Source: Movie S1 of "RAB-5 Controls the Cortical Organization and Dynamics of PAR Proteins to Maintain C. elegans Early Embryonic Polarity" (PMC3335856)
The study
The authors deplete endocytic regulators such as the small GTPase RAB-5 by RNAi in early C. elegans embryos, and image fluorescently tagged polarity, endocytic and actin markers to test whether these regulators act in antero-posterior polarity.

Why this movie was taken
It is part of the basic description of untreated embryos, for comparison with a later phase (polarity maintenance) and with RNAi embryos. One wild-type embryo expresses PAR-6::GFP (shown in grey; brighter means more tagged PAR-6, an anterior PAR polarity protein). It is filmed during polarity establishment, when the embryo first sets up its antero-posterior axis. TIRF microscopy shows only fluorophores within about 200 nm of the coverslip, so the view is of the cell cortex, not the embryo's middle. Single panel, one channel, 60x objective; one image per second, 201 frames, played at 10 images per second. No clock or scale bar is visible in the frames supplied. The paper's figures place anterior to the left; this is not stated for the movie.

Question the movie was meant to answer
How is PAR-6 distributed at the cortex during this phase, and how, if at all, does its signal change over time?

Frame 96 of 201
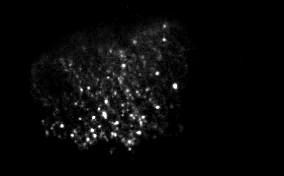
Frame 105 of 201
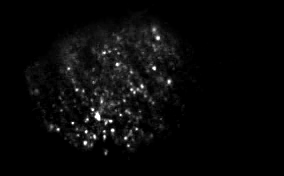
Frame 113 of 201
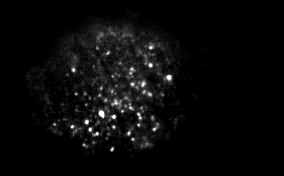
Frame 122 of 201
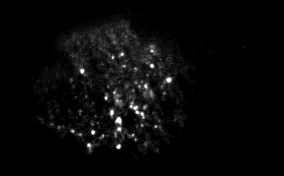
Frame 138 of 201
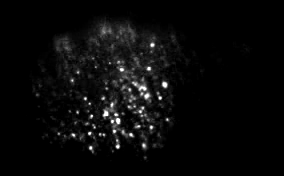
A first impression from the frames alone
Some of the brightest and longest-lived PAR-6 bodies sit at the retreating edge. The outermost patch is faint, hazy or intermittent before about frame 35, again smeared around frames 86-91, then compact and bright from frame 96 to the end. A second body condenses at the posterior corner of the crowded flank between frames 143 and 148 and lasts to frame 200. Together they mark the rear of the foci. In other work PAR-1 and PAR-2 antagonise PAR-3/PAR-6 at the posterior, so clusters closest to the vacated cortex might be expected to dissolve first. Here they persist and brighten. They could sweep up material, be protected by their size, or not be PAR clusters at all (for example vesicles).

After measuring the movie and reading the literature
Bright PAR-6 spot rides the retreating domain edge
In one worm egg, two bright spots of the polarity protein PAR-6 ride at the retreating rear edge of its domain, but rear-edge spots as a group are no brighter or longer-lived than the others.

When a worm zygote polarises, its contracting cortex carries PAR-6 clusters towards the anterior. The first reader noticed bright bodies at the rear of this moving domain and asked why they are not dissolved first, given that posterior PAR proteins oppose PAR-6.

What speaks against the claim comes first. Between frames 96 and 200, 28 rear tracks are no brighter and no longer-lived than 185 others, and only 3 of the 22 brightest lie at the rear, as chance predicts. At matched brightness, lifetimes are equal. The test would have found a two-fold excess, but not reliably a 1.5-fold one. None of the three other testable movies shows a rear excess. The tests that would separate PAR clusters from vesicles, and protection from chance, need a second colour, bleaching or more wild-type embryos, and cannot be run here.

Two individual bodies are real. The outermost can be followed from x=221 to x=145, weakly at first and unbroken from frame 86, and becomes one of the brightest in the embryo. Its signal rises in steps and then stays flat from frame 111, so it does not keep brightening. The corner body brightens when two spots close up between frames 143 and 146. Bodies about as bright sit well inside the domain.

The simplest account is that these clusters ride the flow. The outer body's speed matches the flow of its fellow foci in 6 of 6 time windows. Small satellites vanish beside it. Yet the signal gained exceeds what visible partners bring, so closer approach to the coverslip, or recruitment, must add. Fusion and height are inferred, not seen.

One hint remains. Persistent rear bodies in this embryo more often gain signal, 13 of 15 against 65 of 114, even without the named bodies and at matched speed. But the effect comes from before frame 100; later it is 6 of 8 and not significant. In the rab-5(RNAi) establishment movie only 4 of 11 gain. It was found after looking, and contact was not controlled. That movie also shows a lone blinking posterior body swept forward, of unknown identity.

The paper describes puncta of various sizes with short mean residence, and in what I read does not examine the edge. Flow-driven transport of PAR clusters and slow dissociation of large oligomers are in print; a big cluster surviving at the rear follows from them (inference). I rate this low: true for two bodies in one embryo, ordinary in kind.

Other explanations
1) Mostly TIRF contact: ruffles roll bodies into the evanescent field. For: dip at 86-88; haze anterior to the body rises 9 to 34 grey levels between frames 51 and 200; the paper says puncta appear and disappear from the focal plane. Against: signal flat from 111 to 200 while x changes by 24 px. About 13% as sole cause; likely contributes. 2) Rear bodies really grow faster by sweeping up material. For: p=0.003 against interior tracks; p=0.014 without the named bodies (10 of 12 grow); p=0.006 against others of matched x velocity. Against: post hoc, one embryo; carried by tracks centred before frame 100 (7 of 7, p=0.001), not after (6 of 8, p=0.27), which is the finding's window; absent in S4; contact not controlled. About 9%. 3) Protection by size or a special edge stability: predicts longer lives at the rear; matched lives are equal. About 4%. 4) Vesicle or autofluorescent particle: no second channel; some PAR-6 puncta overlap clathrin. Moving with the cortex excludes debris fixed on the coverslip only. About 4%, poorly constrained. 5) Drift, splice or display: one repeated frame pair at 200-201 cannot create these tracks.

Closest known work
Nearest: PMC5563072 (opened, passages): clusters of PAR-6, PAR-3 and PKC-3 move directionally with cortical flow in establishment, in pseudo-TIRF. Same: flow-carried PAR-6 clusters. Differs: no edge-body analysis in the passages read. PMC11383301 (opened, passages): PAR-3 mean oligomer size rises on the anterior cortex and falls on the posterior in establishment; large oligomers dissociate more slowly than monomers. Same: bright bodies live longer (S1 rho 0.48). Differs: PAR-3 regional averages. PMC10238861 (opened, passages): long membrane residence, not cluster-specific coupling, sets how well PARs are swept. PMC5583741 (opened, passages): review; flow draws Par-3 clusters together in the zygote. Munro et al. 2004, cited there, not opened. Left as new: only the individual rear bodies' histories and an unreplicated growth hint.

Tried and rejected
Brightness and lifetime against edge distance in S1, S2, S4, S5: no rear excess. Brightness-matched lifetimes: equal. Rear growth: positive in S1, negative in S4, and in S1 not significant after frame 100. Speed as the cause of rear growth: rejected, the difference survives velocity matching. Global blur at 86-91: none flagged. General brightening: median bright focus rises only 1910 to 2337, too little for the outer body's roughly 5-fold rise. Conservation of signal at the corner merger: fails. Could not run: PAR-3 or endosome co-imaging, bleaching, height, a second wild-type embryo. Physical speed not computed: the movie has no scale.

